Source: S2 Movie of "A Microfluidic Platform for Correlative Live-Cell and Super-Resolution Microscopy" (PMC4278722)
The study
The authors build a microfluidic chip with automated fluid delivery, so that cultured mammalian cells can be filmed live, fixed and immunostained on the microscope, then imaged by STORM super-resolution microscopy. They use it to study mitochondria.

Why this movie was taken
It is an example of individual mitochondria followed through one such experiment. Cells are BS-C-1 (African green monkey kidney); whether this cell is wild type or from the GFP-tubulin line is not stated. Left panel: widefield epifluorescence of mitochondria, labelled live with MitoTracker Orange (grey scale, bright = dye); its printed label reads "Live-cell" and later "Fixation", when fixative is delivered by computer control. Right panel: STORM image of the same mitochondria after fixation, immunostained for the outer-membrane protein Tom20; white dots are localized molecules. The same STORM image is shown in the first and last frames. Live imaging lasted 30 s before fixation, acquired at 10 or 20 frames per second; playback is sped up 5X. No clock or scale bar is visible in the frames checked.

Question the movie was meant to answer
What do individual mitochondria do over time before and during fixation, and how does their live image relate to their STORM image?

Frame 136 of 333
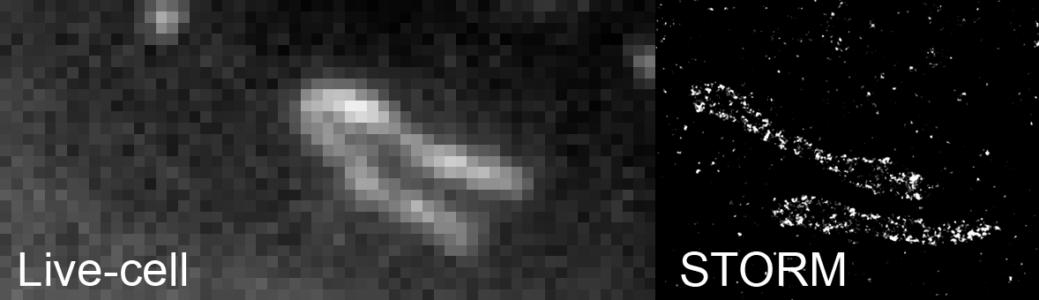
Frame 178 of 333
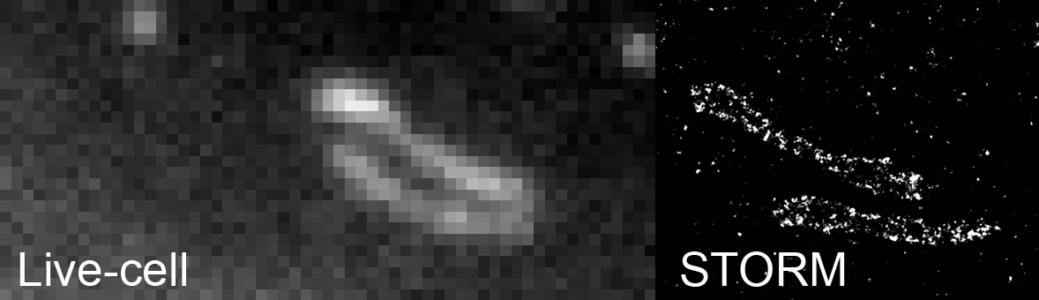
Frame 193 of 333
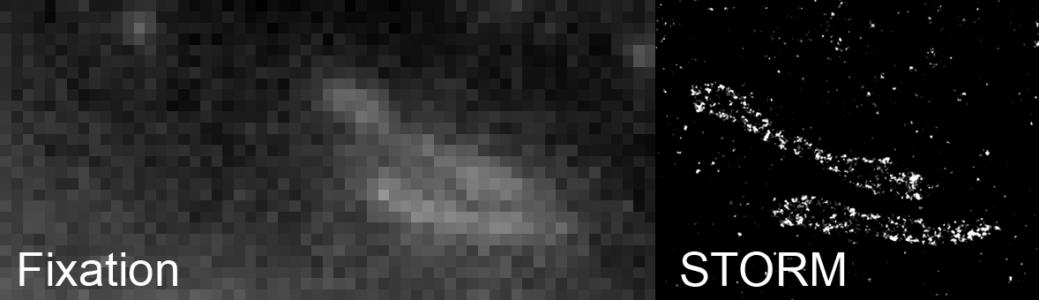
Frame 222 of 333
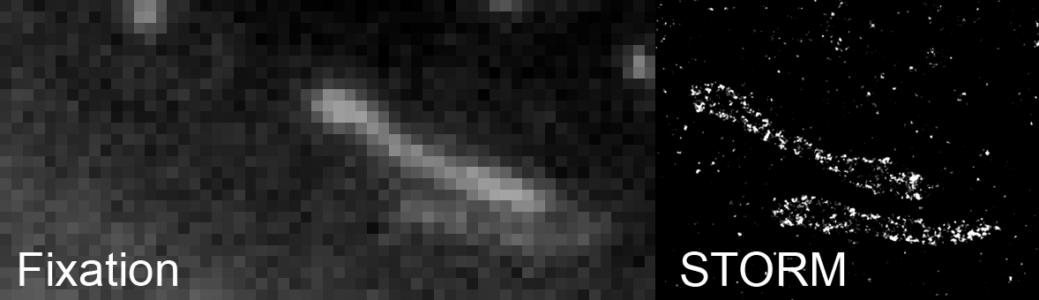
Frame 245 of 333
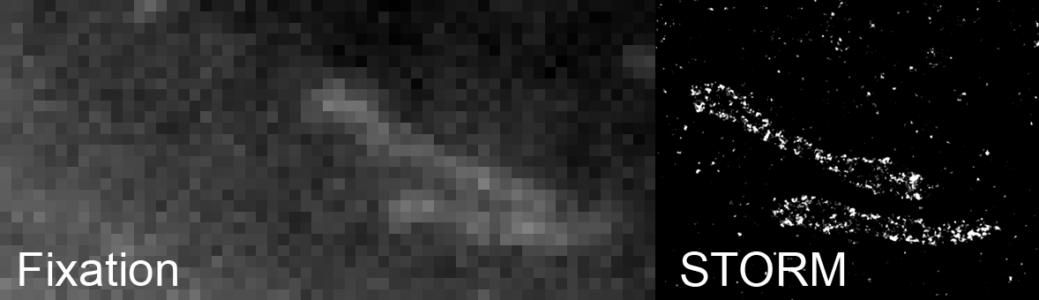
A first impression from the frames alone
The dim stretch of the live mitochondrion seems to coincide with a narrow waist in its Tom20 outline. Seen: from about frame 124 to parting, the first has a bright rear, a dimmer stretch and a brighter outer arm, and the pattern is still faintly present in frame 209. Aligning the two ends of this organelle between panels puts the dim stretch roughly where the Tom20 edges come together, flanked by wider, hollow end regions. Inference: the live dimming reports a truly thinner tubule rather than tilt in depth, and the thinning survives fixation. The notes left this ambiguous. It would make live matrix-dye intensity a usable proxy for diameter, and might mark an arrested constriction. Sparse Tom20 localizations and alignment by eye limit confidence.

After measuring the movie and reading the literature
Dim stretch of a mitochondrion is probably a waist
In one mitochondrion, the dim middle seen in life lies where the super-resolution image of the same organelle after fixation shows a waist of roughly half width, so the dimness probably means a thinner tube, although depth was not measured.

A widefield image of a thin tube reports how much dye lies under each pixel, so a narrower stretch should look dimmer even when its width cannot be resolved. Is the dim middle of this mitochondrion such a stretch? Probably, but the decisive test, depth, cannot be run on these files: there is no 3D STORM, and Tom20 sampling is sparse.

The dim stretch is real. In 91 of 91 usable frames the middle is below 0.8 of both ends. It remains when only the side away from the neighbouring mitochondrion is scored and in the average of fixed frames. Its depth before the two organelles part is inflated by overlap: the rear then falls from 173 to 106 grey levels.

The Tom20 outline has a neck in the same middle third. Nominal width is 430-440 nm at the rear, 195-260 nm in the neck and up to 490 nm in the outer arm; the ratio is 0.54, bootstrap 0.36-0.88. Nanometres assume a shared panel scale, which registration puts 5-15% off.

Dye and width agree with r = 0.69-0.86 in 6 of 6 windows, and zero shift is the best circular alignment in 4 of 6. Against a precise match, the reversed profile also gives 0.35-0.68, as any dumbbell would, and the dip drifts by about half a micrometre. The tapered neighbour is a sharper test: 0.45-0.92 in 5 of 5 windows, always negative when reversed.

In S1, one other cell, 22 of 29 segments are positive and 7 negative; the result survives removal of crowding (median 0.63) and beats 600 random offsets. Those frames are already labelled Fixation. Before fixation the link is weaker, 19 of 29.

Tilt remains the main rival. It is disfavoured because the dip persists across focal states and the outer membrane itself narrows.

The first reader's two extensions fare less well. Dye is not a usable ruler: it falls far less than the square of width. An arrested constriction is unsupported: no division follows, no machinery was imaged, and the neck is about 1 um long. What makes the neck is untested.

The source paper measures area and mean Tom20 density, and no figure viewed shows this organelle. The nearest opened paper, PMC5472732, already reads matrix-label dips as constrictions against Tom20. What is left is one same-organelle confirmation: sound, ordinary, and modestly useful for reading live images.

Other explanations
1. Tilt or defocus of a uniform tube, about 13%. For: the organelles lie at different depths (the neighbour fades at 213-222 while the first stays sharp), and depth is unmeasured. Against: the dip survives several focal states with both flanks brighter, and tilt alone would not halve the Tom20 outline. 
2. Sparse Tom20 labelling faking the waist, about 9%. For: Tom20 amount is about half there and the bootstrap reaches 0.88. Against: the localizations form one compact band, and the dye, an independent label, dips too. 
3. Inner-compartment constriction or lower dye loading as sole cause, about 4%: the Tom20 outline also narrows. 
4. Narrowing produced by fixation, about 2%: the dye dip precedes fixative. 
5. Overlap with the neighbour inflates the contrast before parting: seen, as a contribution (rear 173 to 106, dip/rear about 0.37 to 0.68). Cannot be the whole cause, as the dip persists after parting. 
The cause of the neck itself (pulling, ER wrapping, light stress from red dye) is untested.

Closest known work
Nearest: PMC5472732 (opened by keyword). Same: matrix-label intensity dips read as constrictions, compared with Tom20-GFP. Differs: neuronal, repetitive, inner compartment narrowing independently of the outer membrane; here the Tom20 outline narrows too. PMC11853634 (opened by keyword): constricted and expanded regions in red-dye-stained fibroblasts, matched to electron tomography. Differs: phototoxic beads under restricted fission. PMC10998583 (opened by keyword): thin tubules extending from a bulkier body, which disconnect or retract. Differs: outer-membrane label, pulled tail. PMC5529290 (search abstract only): diameter of sub-resolution cardiac tubules from surface and volume dyes. PMC13627768 (opened by keyword): pearling review; the passage returned did not address dye against width. Left as new: only a same-organelle comparison of live dye with a Tom20 STORM outline for one neck, and its rough repeat in one other cell.

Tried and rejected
Dye as square of width: rejected as a quantitative description (0.47-0.68 against 0.24). Dye following Tom20 amount: weaker. Overlap as whole cause: rejected. Crowding as cause of the S1 link: not supported; partial r still positive in 22 of 29, and 12 of 15 raw positive in the less crowded half. 
Results against the reading: reversed main profile r = 0.35-0.68, and zero shift only third of 15 in the last window; neighbour r 0.45, 0.18 without ends, at 187-191; S1 negatives 7 of 29, four of which stay negative after crowding is removed; first S1 null with small offsets ambiguous (medians -0.28 to 0.50 against 0.66); isolated S1 segments by the first criterion 2 of 5 positive at threshold 35, 5 of 7 at 45, 4 of 7 at 60; threshold 60 Wilcoxon p 0.439, with undefined values from constant widths; between-organelle link not significant at thresholds 45 and 60 (p 0.078, 0.171); pre-fixation S1 match weaker (0.40). No duplicate frames. First script failed on a missing module.

